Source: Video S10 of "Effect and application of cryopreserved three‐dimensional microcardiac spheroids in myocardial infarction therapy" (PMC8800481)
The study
The authors make heart muscle cells (cardiomyocytes) from human pluripotent stem cells, select them by the surface protein CD71, and form them into three-dimensional aggregates of different sizes. They test how single cells and aggregates cope with low oxygen, with freezing and storage in liquid nitrogen for 6 months, and with transplantation into infarcted rat hearts.

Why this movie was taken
The text cites videos S10 to S13 together for the freezing and thawing experiment. The caption gives only the number, so it is unsure whether these aggregates are shown before freezing or after thawing, and which size group or cell line was used (probably induced pluripotent stem cell-derived). It is a single transmitted-light view of many aggregates in a dish, with no visible fluorescent marker. No clock, label or scale bar is visible in the frames supplied; frame interval and scale are not given.

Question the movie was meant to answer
What condition are the cardiomyocyte aggregates in, and what activity, if any, do they show during the recording?

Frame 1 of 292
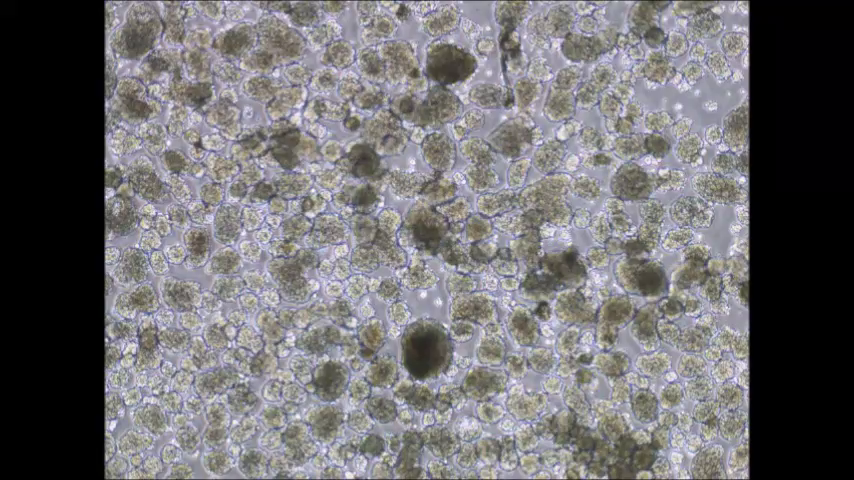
The dish holds hundreds of cardiomyocyte aggregates, small pieces of heart muscle built from stem cell-derived cells. In such tissue, cadherin junctions bind the cells together and gap junctions couple them electrically. Immature cardiomyocytes typically depolarize on their own; calcium enters, triggers more calcium release from the sarcoplasmic reticulum, and myosin shortens the sarcomeres. A coupled aggregate should therefore twitch as one unit, while separate aggregates keep their own rhythms unless they fuse or tug on one another.

Freezing threatens this machinery through ice, osmotic stress and slow cryoprotectant entry into thick tissue, so beating would be a direct test of function, though this movie could precede freezing or follow thawing.

At this moment the aggregates are cohesive: most are rounded, with granular, cell-packed interiors and distinct borders, and few have visibly fallen apart. Their sizes vary widely, and several abutting or lobed ones are probably adhering or merging. The largest are nearly opaque, which thickness or overlap alone could explain; a hypoxic or dying core is possible but unproven without a viability stain. Small bright bodies between them are probably loose cells, tiny clusters or debris. Intact shape suggests preserved adhesion, but a still frame cannot show whether any aggregate contracts.

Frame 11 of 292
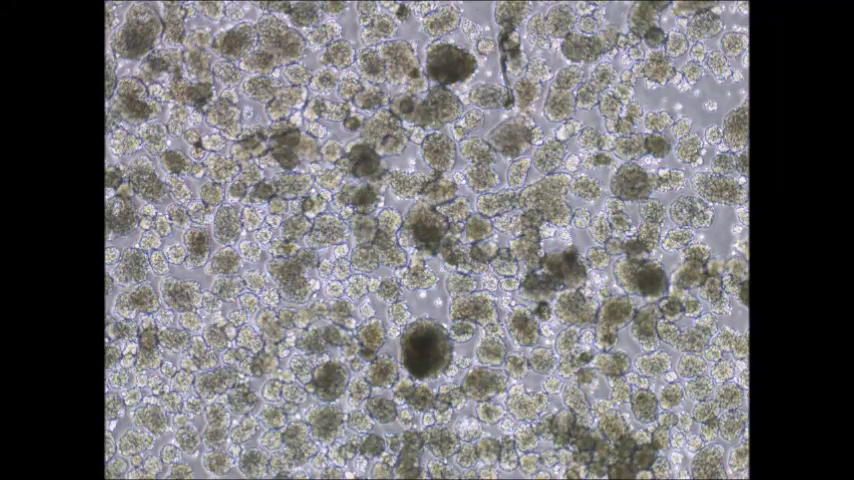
Some aggregates are already beating, though each twitch is so small that it is easily missed by eye. The large, very dark aggregate near the top of the culture shifts slightly as a unit by frame 3, holds that position until about frame 8 and returns by frame 11. The large dense spheroid creeps back over the same frames, as tissue would if frame 1 caught it at the end of a contraction. Around frame 9 the group at the right edge and an aggregate well below the dark group right of centre begin to shift in their turn.

A brief displacement with return is what coupled heart muscle does when calcium release engages myosin and is then cleared. Neighbouring aggregates stay still at these moments, and the starts do not coincide, so a change of the whole image does not explain them. Separate pieces of tissue are probably paced by their own spontaneously depolarizing cells. Many other aggregates are at rest here, which over so few frames may simply be diastole.

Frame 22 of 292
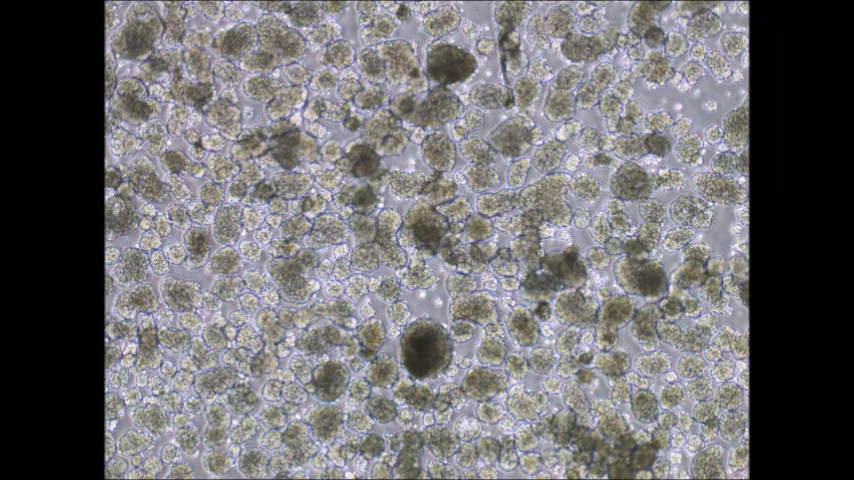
More aggregates contract and relax, each at its own moment. The irregular dark group right of centre starts to shift at about frame 14, is most displaced near frame 17 and is nearly back by frame 22. The aggregate below the thin upright strand, in the upper part of the culture, twitches from about frame 10 to 18. The group at the right edge, which started around frame 9, is already relaxing, and the large dense spheroid is at rest.

The onset takes only a few frames and the return is slower. This asymmetry fits cardiomyocytes, in which calcium released from the sarcoplasmic reticulum engages myosin quickly but must be pumped away before the sarcomeres lengthen. When the dark group contracts, the small dark body just below it is carried a little with it, so the two touch or adhere.

These twitches show living, excitable muscle in the aggregates that move. For those at rest, so short a window cannot separate a long diastole from inactivity.

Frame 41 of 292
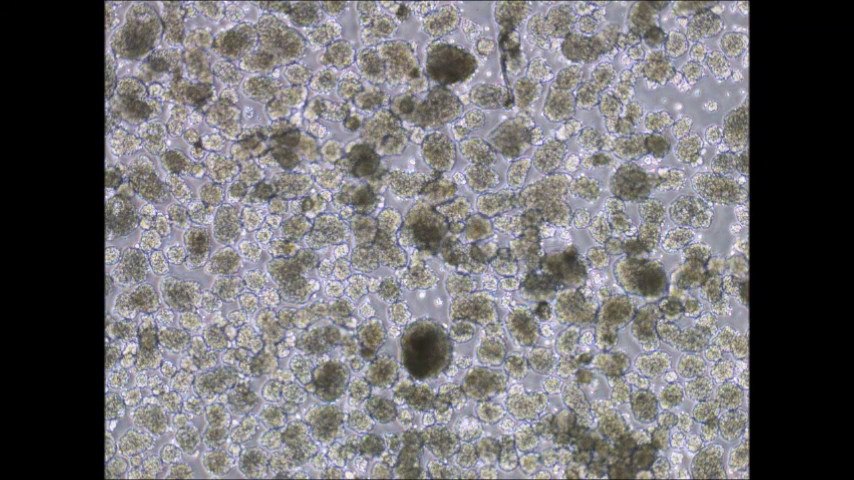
A new set of aggregates fires while those that beat earlier rest. The dense cluster at the lower right contracts from about frame 23 and is most displaced near frame 29. The broad pale aggregate right of centre follows from about frame 31 to 39, together with the column of small aggregates below it, and lobed pale tissue between the central dark aggregate and the large spheroid twitches at much the same time.

The broad pale aggregate seems to twist as it shortens, because its tissue moves around a point inside it while the column beneath is drawn sideways. Myofibrils lying in different directions, or attachment on one side only, would produce such a turn. The column and the pale aggregate move together, so they are mechanically joined and may share an action potential through gap junctions; pulling alone would also work.

At frame 41 the large dense spheroid is just beginning to shift. If playback is near ordinary video rate, a guess, these twitches last a few tenths of a second, within the contraction and relaxation times measured in single stem cell-derived cardiomyocytes (PMC3984432).

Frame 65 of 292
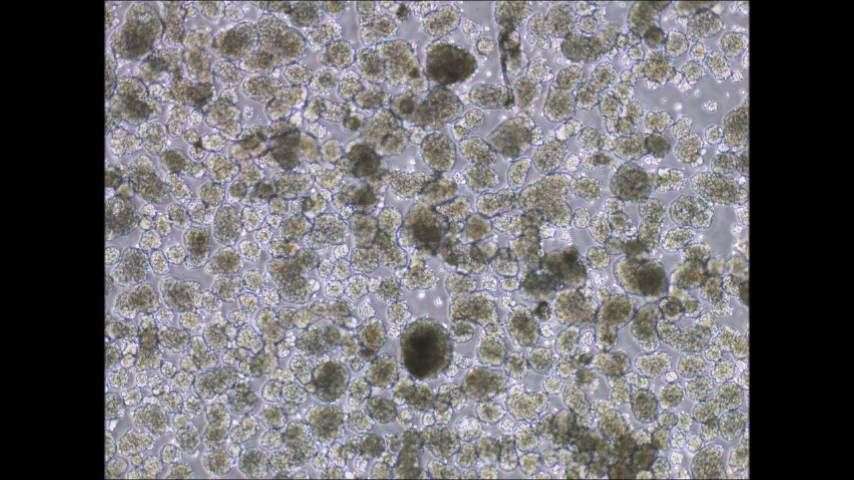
The large dense spheroid beats. It starts to shift at about frame 41, is furthest displaced near frame 45 and has mostly returned by about frame 52. The very dark aggregate near the top twitches again from about frame 47 to 59, some 45 frames after its first beat. Each moves largely as one piece, as expected when gap junctions carry the action potential through the tissue. The movement is only about one or two percent of the spheroid's width and is more a shift than a visible shrinkage, so part of the shortening may be along the line of sight or resisted by stiff tissue.

By frame 65 the paired dark aggregates in the upper-left part of the culture have begun to contract, and the gap between their lobes looks less distinct. The group at the right edge has also started a second beat, about 54 frames after its first.

Return of the same aggregates after a pause points to spontaneous pacemaking. The loose bodies just above the spheroid are barely affected by its beat, so the motion belongs to the tissue and not to the dish or the camera.

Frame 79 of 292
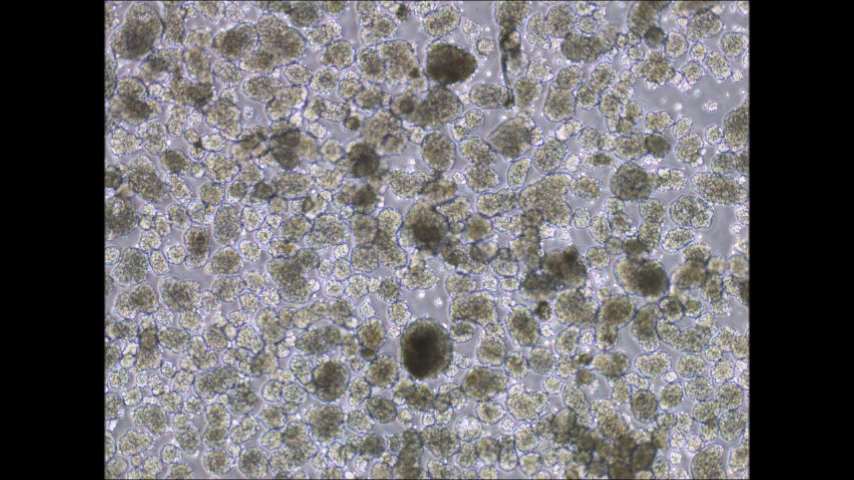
The paired dark aggregates in the upper-left part of the culture complete a beat: they are most displaced around frame 69 and have relaxed by frame 79, when the cleft between their lobes is distinct again. The dark rounded aggregate beside them contracts over nearly the same frames, from about 65 to 84, with a fast start and a slow return. Its tissue moves further than the pair does.

Elsewhere the group at the right edge finishes its second beat, the dense cluster at the lower right peaks again near frame 79, about 50 frames after its first beat, and an aggregate in the left part of the culture gives a brief twitch centred on frame 77. At frame 79 the small rounded aggregate below the large two-part one near the right edge is just starting.

The near coincidence of the pair and the rounded aggregate could mean electrical coupling or chance; one shared beat does not decide. Slow relaxation would fit immature cardiomyocytes, which often clear calcium slowly, although passive recoil of dense tissue could slow it too.

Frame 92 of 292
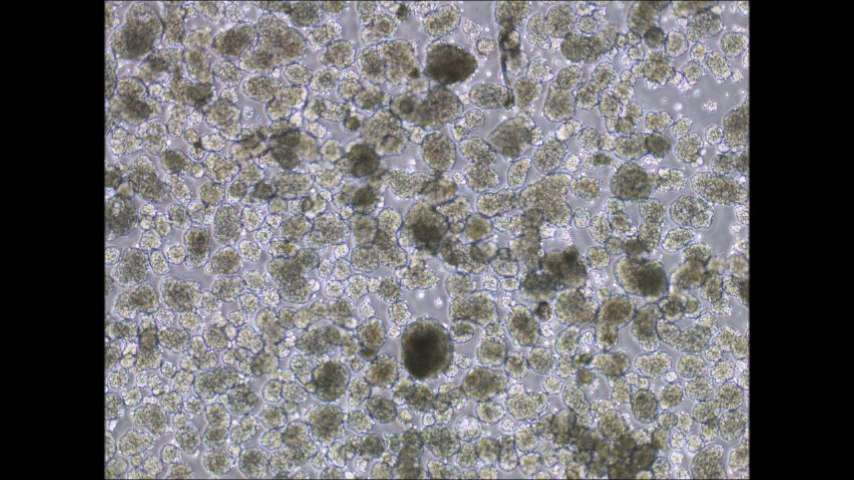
The large dense spheroid contracts for the second clearly seen time, from about frame 86 to a peak near 90, about 45 frames after the previous beat. Its slight change of outline by frame 92 is therefore the tissue being pulled to one side by its own sarcomeres, and it has not yet relaxed.

Near the right edge, the small rounded aggregate below the large two-part one gives one of the strongest twitches in the culture, from about frame 78 to 90. It moves by a visible fraction of a cell-sized feature and pulls the two-part aggregate's near side with it, so the two are attached. The broad three-lobed aggregate near the upper-left corner contracts between about frames 84 and 92, its right-hand lobe drawing sideways, while the paired dark aggregates below it rest.

Different aggregates keep different times, so there is no pacemaker for the whole dish. Each coupled piece of tissue probably follows whichever of its own cells reaches threshold first.

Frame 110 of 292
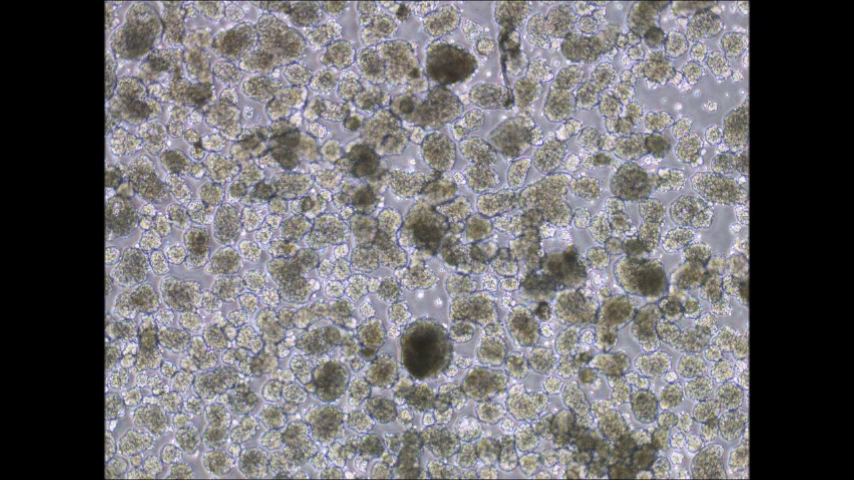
The large dense spheroid relaxes from its beat by about frame 97 and then rests, while other aggregates take their turn. The very dark aggregate near the top contracts from about frame 98 to 107, close to 50 frames after its last beat, so it is keeping a rhythm similar to the spheroid's but not in step with it. The aggregate below the upright strand twitches over the same frames, nearly 90 frames after its first beat, and therefore beats about half as often. Lobed pale tissue between the central dark aggregate and the large spheroid twitches around frame 98.

These differences in interval are what independent pacemaking predicts. The rate at which cells drift back to threshold depends on their pacemaker and background currents and on calcium cycling, which probably vary between aggregates.

The paired dark aggregates in the upper-left part of the culture are close to rest; any motion there is much weaker than their beat around frame 69. By frame 110 the irregular dark group right of centre has begun to contract again.

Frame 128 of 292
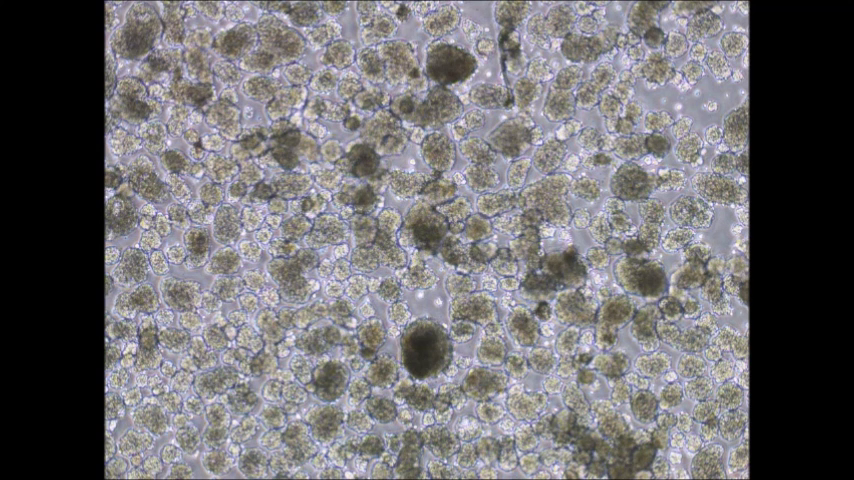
The irregular dark group right of centre beats again, from about frame 109 to 118, some 95 frames after its first beat. As before, the small dark body just below is carried with it and the column of small aggregates above is tugged slightly, so force passes through their contacts. The aggregate well below the group beats over much the same period. The group at the right edge starts its third beat near frame 119, keeping an interval of about 57 frames, and the dense cluster at the lower right starts near frame 122, keeping one close to 50. The clearer internal borders in that cluster are part of real movement: its lobes shift toward one another and are still displaced at frame 128.

The broad pale aggregate right of centre and its column are just starting, again shortly after the dark group. The same order appeared in their first beats. A delay this long would be slow for an action potential crossing a gap junction, so similar independent rates are the likelier cause.

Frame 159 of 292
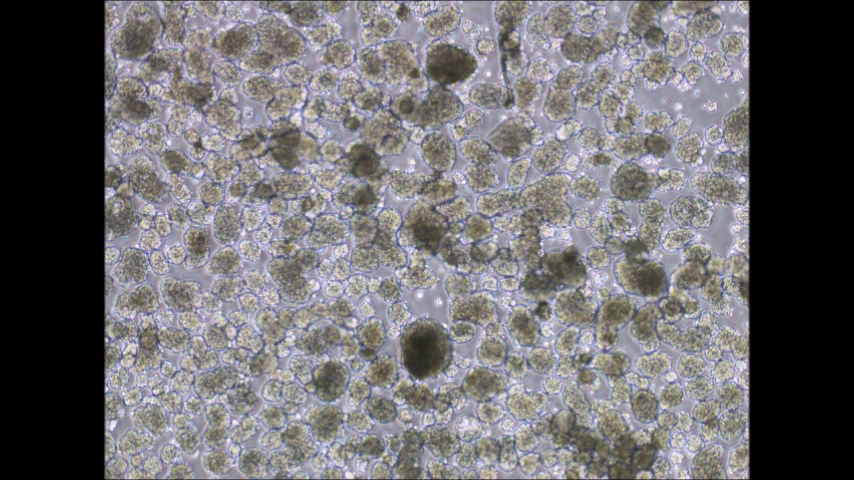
The culture keeps beating past the midpoint of the recording. The broad pale aggregate right of centre and the column joined to it are fully contracted near frame 131 and relaxed by about frame 140, roughly 96 frames after their previous beat. The large dense spheroid contracts from about frame 130 to 140 and the very dark aggregate near the top from about 146 to 155, both keeping intervals in the mid-to-high forties. The paired dark aggregates in the upper-left part of the culture beat again around frames 129 to 139.

Two kinds of rhythm now stand out: a faster one repeating every 45 to 60 frames and a slower one at about twice that. The dark group right of centre belongs to the slower kind and is resting here, which is why it shows no shortening of its own.

The steadiness of each aggregate's interval suggests intact pacemaking and calcium reloading between beats. Lobed pale tissue between the central dark aggregate and the large spheroid is contracting again by frame 159.

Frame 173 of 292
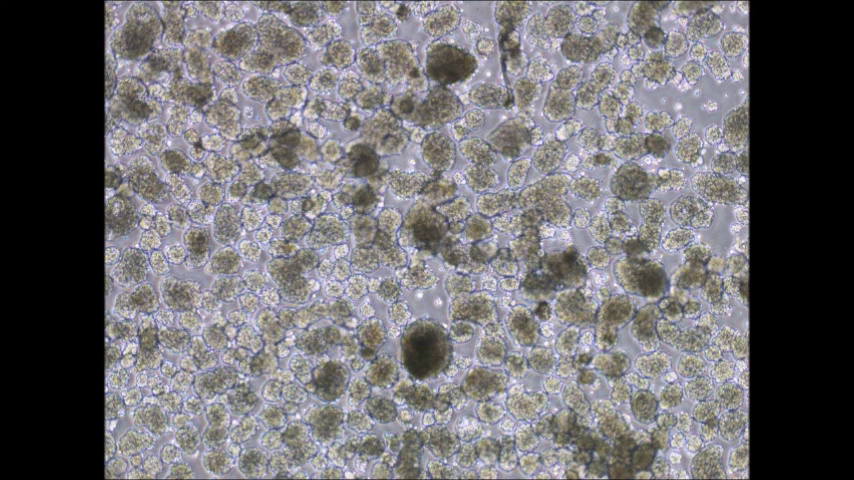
Several aggregates contract close together in this interval. The dark rounded aggregate beside the upper-left pair starts near frame 164 and is strongly displaced by frame 171, so its sharper internal contour accompanies a real beat, about 99 frames after its last. An aggregate in the left part of the culture starts at the same frame and has already relaxed by 173. Near the right edge, the small rounded aggregate and its two-part neighbour shift together from about frame 165, and the dense cluster at the lower right starts near 167.

The nearly simultaneous starts lie far apart with resting tissue between them, and in the previous cycle the rounded aggregate and the left-hand one began several frames apart. They are probably independent rhythms of similar length passing through the same phase, since no electrical path joins them.

The upper-left pair itself beats less often than I could judge from its cleft: its full contractions came near frames 69 and 133, about 64 frames apart. At frame 173 the large dense spheroid begins its next beat.

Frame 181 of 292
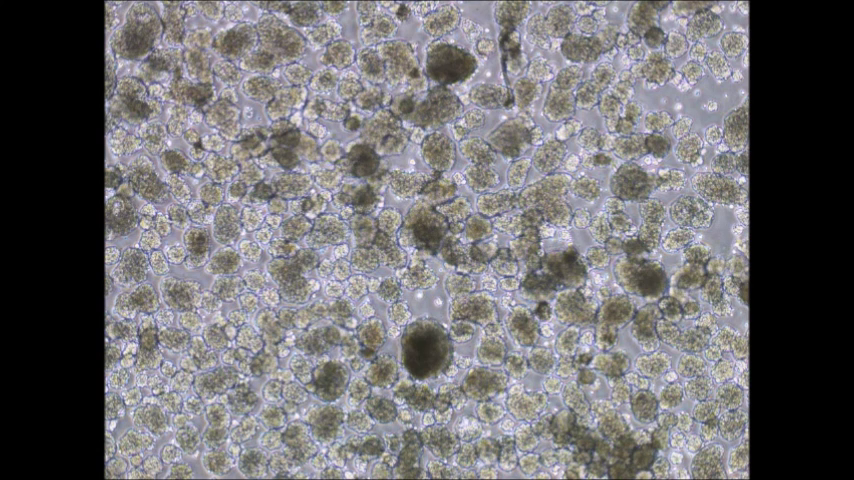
The group at the right edge begins a real contraction, and it carries its neighbours. Its tissue starts to shift near frame 175 and is most displaced by frame 181, about 56 frames after its previous beat. The small rounded aggregate below the large two-part one has just finished its own twitch, and it is now drawn the other way along with the aggregate touching it. Its changed border therefore reflects tilting and shifting by an attached, contracting neighbour.

This is a useful case of two rhythms in touching tissue. If gap junctions joined the two strongly, one action potential should fire both; instead they contract at different times and tug each other in turn. They are mechanically attached but probably not well coupled electrically.

The large dense spheroid also beats, from about frame 173 to beyond 180, keeping an interval near 44 frames. The broad three-lobed aggregate near the upper-left corner is starting at frame 181, nearly 100 frames after its last beat.

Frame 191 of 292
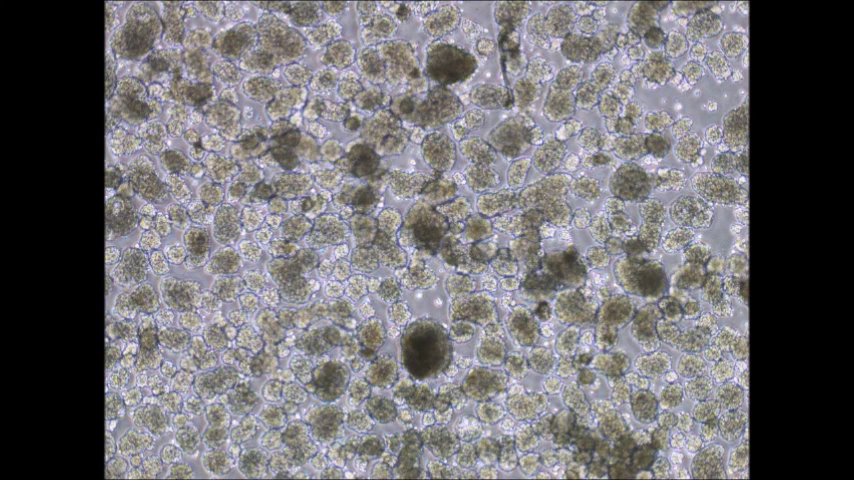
The group at the right edge relaxes, completing the beat that began near frame 175. The return is slow and unfinished at frame 191, so the small rounded aggregate attached to it has not fully regained its place and its border still looks changed. Slow lengthening fits immature cardiomyocytes that clear calcium gradually, though drag from attached tissue would also slow recoil.

The broad three-lobed aggregate near the upper-left corner contracts from about frame 181 to 189 and relaxes promptly by comparison, so relaxation speed differs between aggregates. The paired dark aggregates below it start another beat near frame 185, about 56 frames after their last, and are still contracted. The aggregate below the upright strand twitches from about frame 186, 88 frames after its previous beat, the same interval it kept before.

The large dense spheroid goes from the end of its contraction to rest. Beating therefore continues across the culture, with each aggregate holding its own phase.

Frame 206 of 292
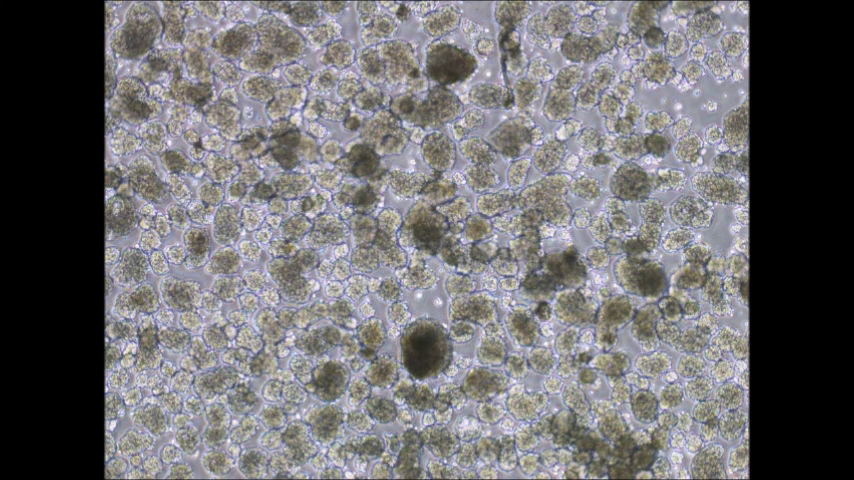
The very dark aggregate near the top contracts from about frame 195 to 203 and relaxes, some 49 frames after its previous beat. The paired dark aggregates in the upper-left part of the culture relax slowly from theirs and are close to rest by frame 206. The dark rounded aggregate to their right is resting; its curved internal contour probably marks two lobes or overlapping tissue.

The thin tissue above the central dark aggregate is briefly displaced around frame 193 and returns, so tissue this thin does move when it or something attached to it contracts. I cannot tell which of the two it is.

Late in the interval the aggregate well below the dark group right of centre starts a new beat, and at frame 206 the dark group itself begins, about 97 frames after its last. The long, regular rest between these slower beats is filled in other aggregates by activity, so at any moment most tissue is in diastole even though many aggregates are beating.

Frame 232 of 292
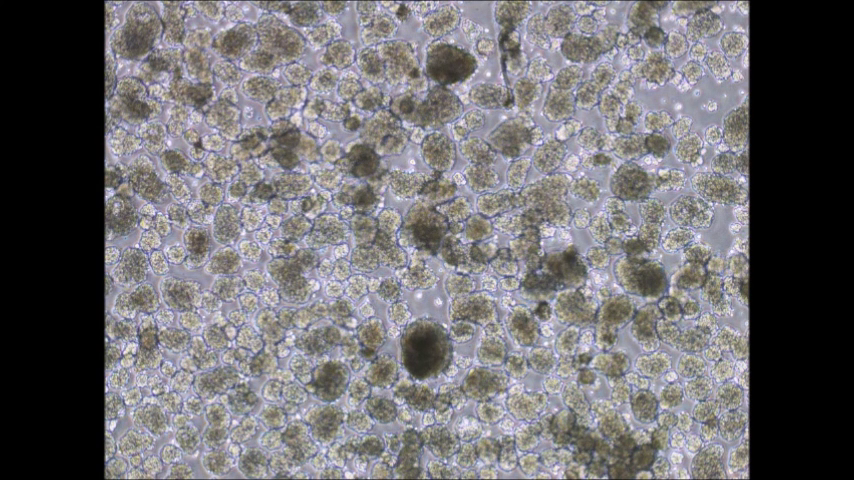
The irregular dark group right of centre contracts from about frame 206 to 215, its third beat at an interval of 95 to 97 frames. The small dark body below is pulled along with it, and the column of small aggregates above shifts slightly, so these contacts do carry force. About 20 frames later the broad pale aggregate above twists in its own beat, and the column moves several times further with it than it did with the dark group. The column is therefore attached to both but belongs functionally to the pale aggregate.

The order of the two beats has been the same in all three cycles, with a gap of about 17 to 20 frames. Two unlinked pacemakers of nearly equal rate would give this, and mechanical tugging might nudge one by the other; direct electrical conduction should be faster.

The large dense spheroid beats between about frames 218 and 227, and the dense cluster at the lower right at nearly the same time. The loose bodies just above the spheroid scarcely respond.

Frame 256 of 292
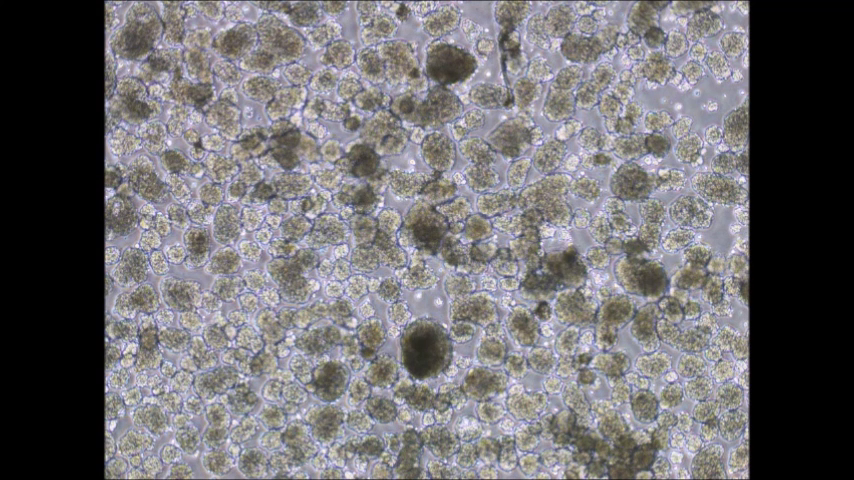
The group near the right edge beats again, from about frame 237 with slow relaxation by 255, and carries the small rounded aggregate and the near side of the large two-part one with it. The darker, more distinct borders there about midway through the interval accompany this movement. The interval since its last beat is about 62 frames, slightly longer than before. As it relaxes, the two-part and small rounded aggregates start their own contraction in the opposite direction, so the attached tissue again fires at two different times.

The paired dark aggregates in the upper-left part of the culture give one of their clearest beats, from about frame 240 to 250, and the very dark aggregate near the top contracts from about 242. The large dense spheroid is at rest.

Small changes of interval in otherwise steady rhythms would be normal for spontaneous pacemaking. Stretch from a contracting neighbour can also shift when cardiomyocytes fire, but nothing here separates that from ordinary variability.

